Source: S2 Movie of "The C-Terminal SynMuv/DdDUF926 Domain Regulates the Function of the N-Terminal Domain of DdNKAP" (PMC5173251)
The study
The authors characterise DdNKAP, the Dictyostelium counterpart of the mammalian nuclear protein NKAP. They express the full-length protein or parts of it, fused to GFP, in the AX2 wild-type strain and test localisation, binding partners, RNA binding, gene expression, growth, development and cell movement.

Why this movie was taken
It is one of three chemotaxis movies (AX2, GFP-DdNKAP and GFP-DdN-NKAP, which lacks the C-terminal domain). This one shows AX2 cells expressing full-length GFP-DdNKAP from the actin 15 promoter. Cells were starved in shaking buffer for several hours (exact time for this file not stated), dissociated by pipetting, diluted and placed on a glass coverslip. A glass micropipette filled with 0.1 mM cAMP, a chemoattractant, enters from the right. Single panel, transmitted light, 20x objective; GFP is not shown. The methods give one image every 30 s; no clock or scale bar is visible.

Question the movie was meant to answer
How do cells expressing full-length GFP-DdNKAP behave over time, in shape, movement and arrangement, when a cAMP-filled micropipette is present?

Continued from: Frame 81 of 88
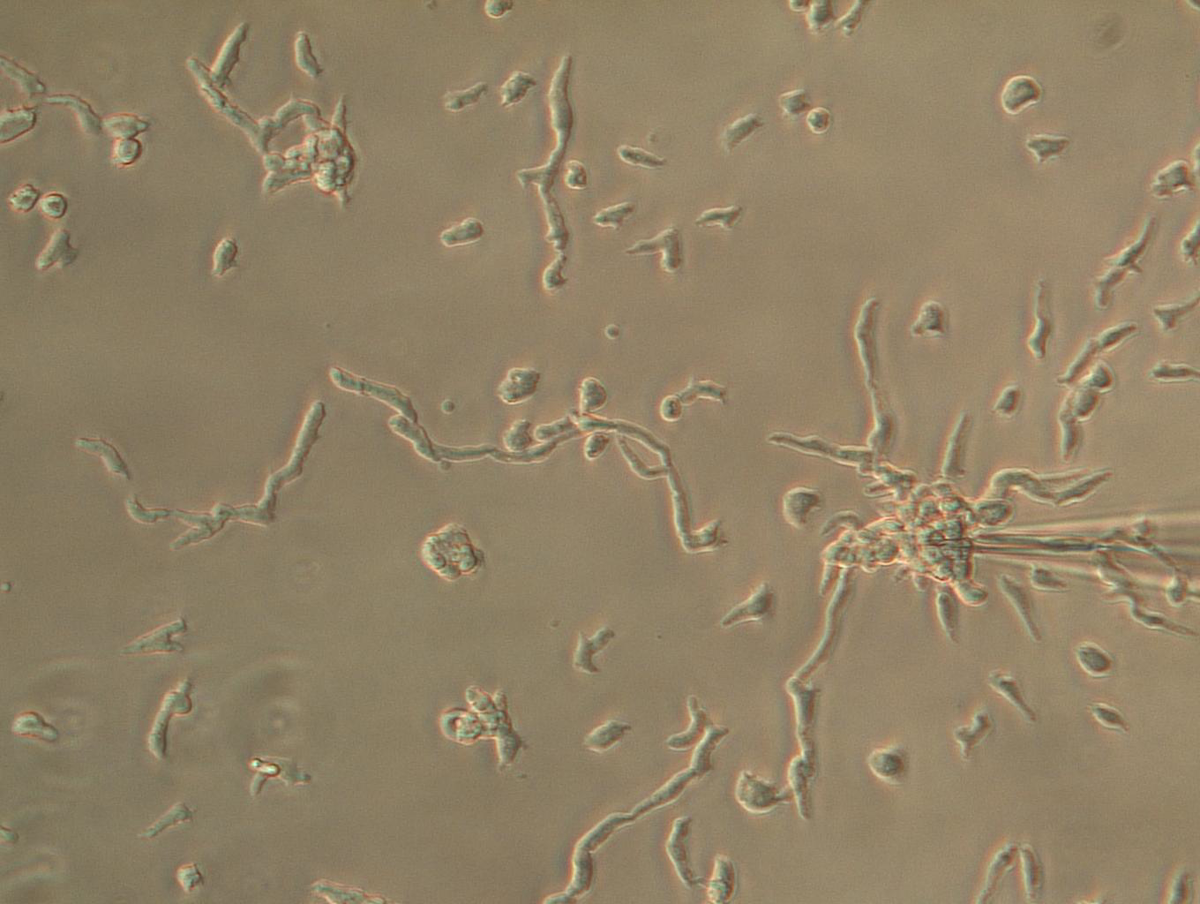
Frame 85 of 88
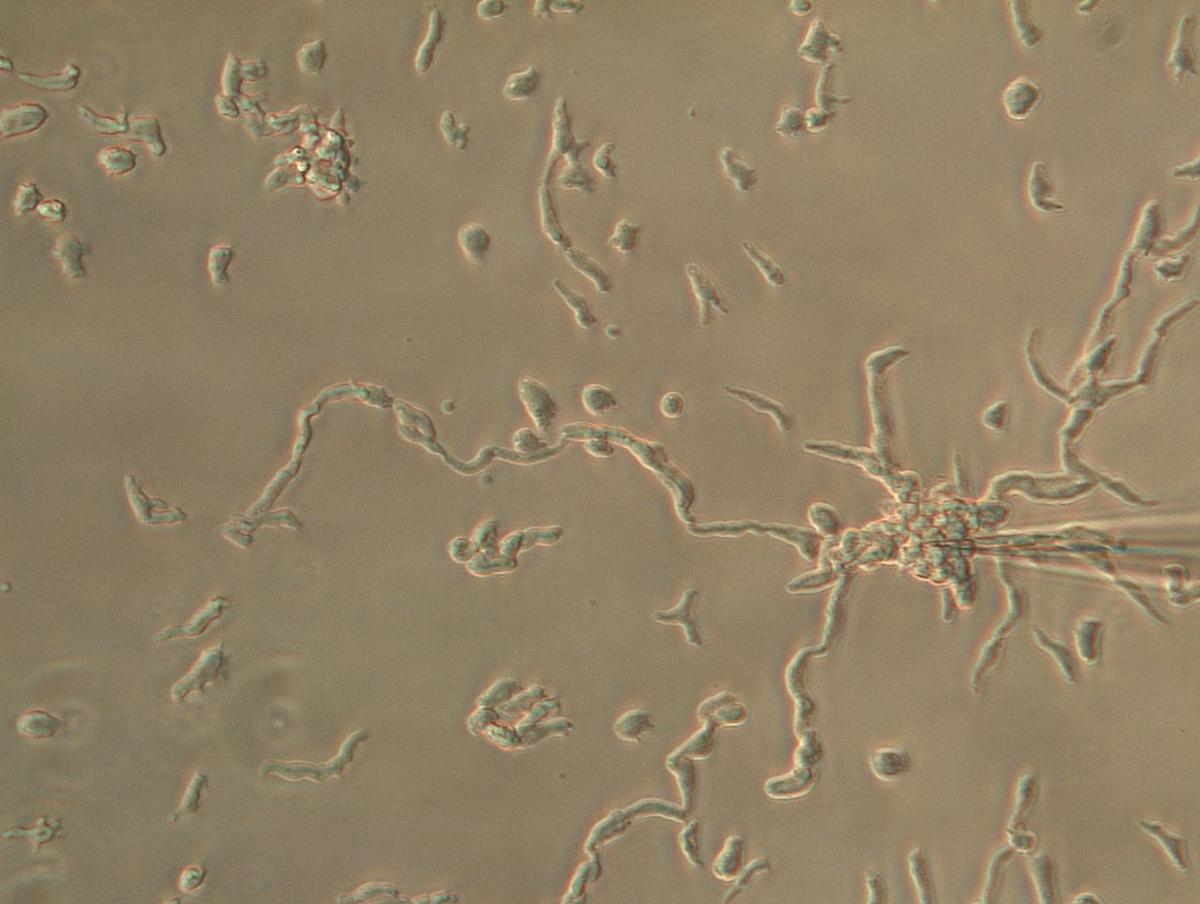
The aggregation territory now extends deep into the field, as separate chains join into one stream that reaches the cAMP source. The mid-field chain's ragged front settles into one elongated leader that docks on the clump within about 1.5 min. The mid-left leader then bends over and contacts the chain's tail, giving a nearly continuous stream. Docked cells probably relay cAMP down the line while adhesion holds it together, though the mid-left chain sheds its rear cell.

Above the shaft, the file that had broken up reassembles with neighbours into a branched stream on the upper arm, so its separation was temporary. The oval cell beside the lower stream elongates to become its tail, and the larger cell left by the early split, after creeping only about three cell diameters since then, reaches the clump's edge. Some weakly responding cells can therefore still be recruited.

The two balled mid-field clusters open into rods pointing tipward as cells in the middle of the field surge again, about 5 min after the last surge, which fits another relay pulse. The response is uneven: the upper-left group stays bunched, a single mid-field cell becomes three-pronged, and the lower branched file breaks, relinks, then curls at its front.

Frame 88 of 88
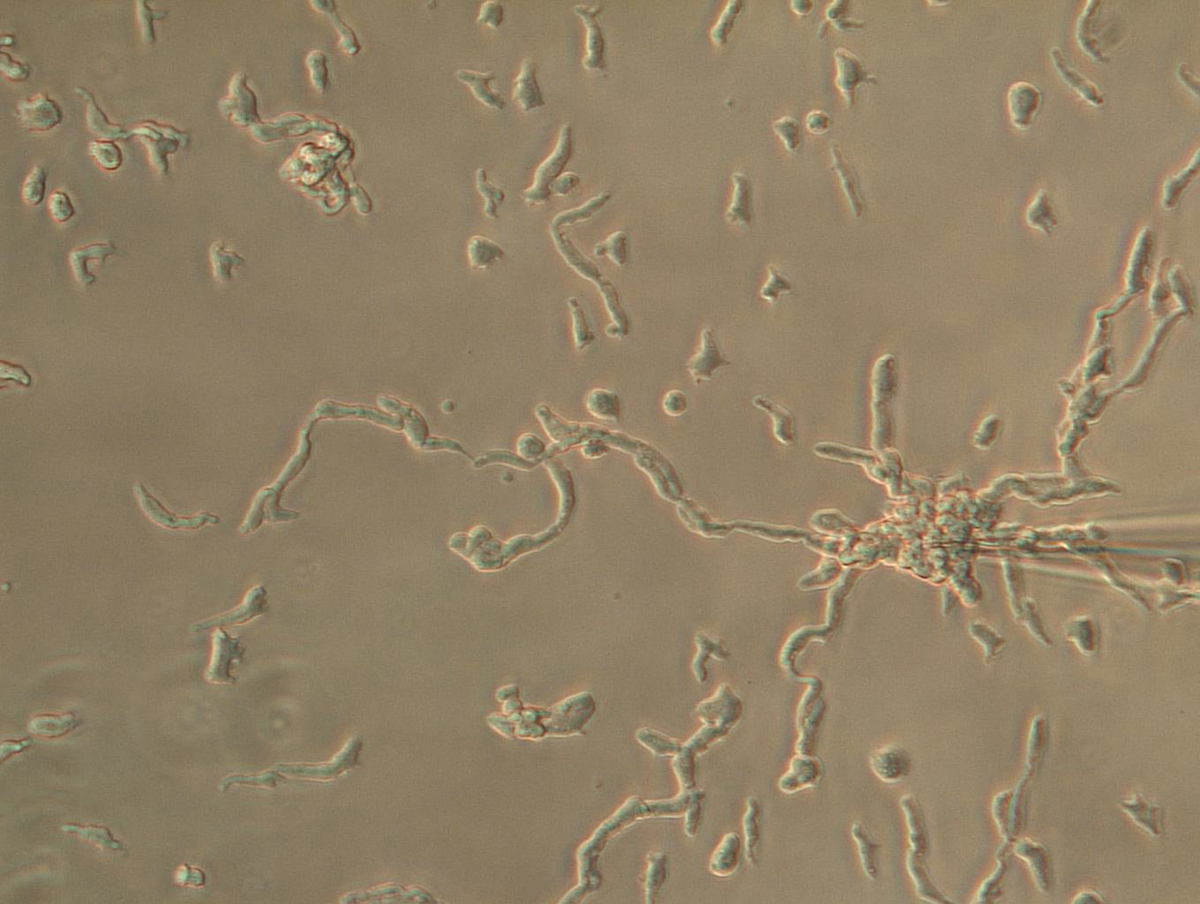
The long stream is now a source of attraction in its own right. Over about 1.5 min, one of the opened mid-field clusters sends out a slender leader that curves up to the stream's side, not toward the pipette, and touches it. An oval cell just above also elongates and attaches by its front. This is the clearest sign yet that streaming cells draw in neighbours, probably by relayed cAMP, though the leader could have met the stream by chance.

The other opened cluster packs together again, so its polarisation was brief. Single cells above the stream turn from slender or forked to star-shaped, while cells within it stay elongated, perhaps because contact stabilises one front. The lower stream buckles and its tail cell becomes compact, but it holds.

Over the movie, cells carrying full-length GFP-DdNKAP polarise, chemotax and stream, with uneven timing and fragile contacts. Whether DdNKAP alters this needs the AX2 comparison.

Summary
Starved Dictyostelium normally express cAMP receptors, sense cAMP gradients through actin-rich fronts and contractile rears, and relay the signal to followers. Times assume 30 s per frame. At the start, these cells were scattered and mostly compact or angular. By about 5.5 min some had elongated and moved toward the pipette, and by 11 min cells on several sides were converging. The first cells packed against the tip by 15.5 min. Tipward movement then faded across most of the field, with a lull near 19-20 min, and returned in surges near 22.5, 26.5, 31.5, 36.5 and 41.5 min. From about 23 min attached cells gained followers, and short branched streams formed around a growing clump. Farther out, files repeatedly formed, bent, broke and rejoined. The surges, 4-5 min apart and about a minute later farther from the source, suggest relay pulses, though cAMP was unseen and individual groups varied. By 42 min separate chains had joined into a nearly continuous stream reaching the clump, and at 43.5 min neighbours were attaching to its side. Some round cells scarcely responded throughout.

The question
Cells expressing full-length GFP-DdNKAP can polarise, chemotax and stream toward cAMP. Many change from compact (frame 1) to slender and converging (frames 23-43), then form a branched aggregate (frame 60) with long head-to-tail streams (frames 85-88). Responses are uneven: polarity is often lost, files break, and some cells stay round. The movie answers the descriptive question clearly for shape and arrangement. For movement it shows net approach that comes in surges, but without a scale bar it gives no absolute speed, and persistence of single cells was not measured. It cannot show whether DdNKAP changes behaviour. In the companion movies, AX2 cells also gather at the tip but form few lasting streams, and GFP-DdN-NKAP cells build thick streams. These are single movies that differ in cell density, with starvation time not stated for this file, so the contrast is only suggestive. Expression in individual cells is also unseen, so uneven responses cannot be tied to fusion level.

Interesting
1. Tipward movement away from the clump surged five times, 4-5 min apart (near frames 46, 54, 64, 74 and 84), with cells farther out peaking about a minute later and several rounds of elongation following. This is probably an outward relay wave; in other work the wave period shortens to about 3-4 min during aggregation [PMC10027319]. Confidence is moderate, since single groups were out of step and the AX2 movie shows only a weaker rhythm of similar spacing. A cAMP FRET reporter such as Epac1-camps, with cell tracking, would test it.

2. The upper-left files bunched into a clump that persisted far from the pipette (frames 60, 75, 88). It could be an endogenous signalling centre competing with the pipette, or simply a jam of adhering cells. I am sure of the clump but unsure of its cause. Cell tracks around it, cAMP imaging and adenylyl cyclase (acaA) mutants would separate these.

3. Two large cells came apart between frames 23 and 32. A broad granular cell split into two unequal cells: the smaller stayed round and in place to the end, while the larger crept about three cell diameters and reached the clump near frame 85. A forked cell was pulled into two bodies joined by a long thread. Cytokinesis or traction-driven splitting of multinucleate cells could explain both. The separations are clear, the mechanism uncertain, and the forked body may have been two cells pressed together. Nuclear and myosin II markers would distinguish these, and counting nuclei across strains would show whether DdNKAP matters.

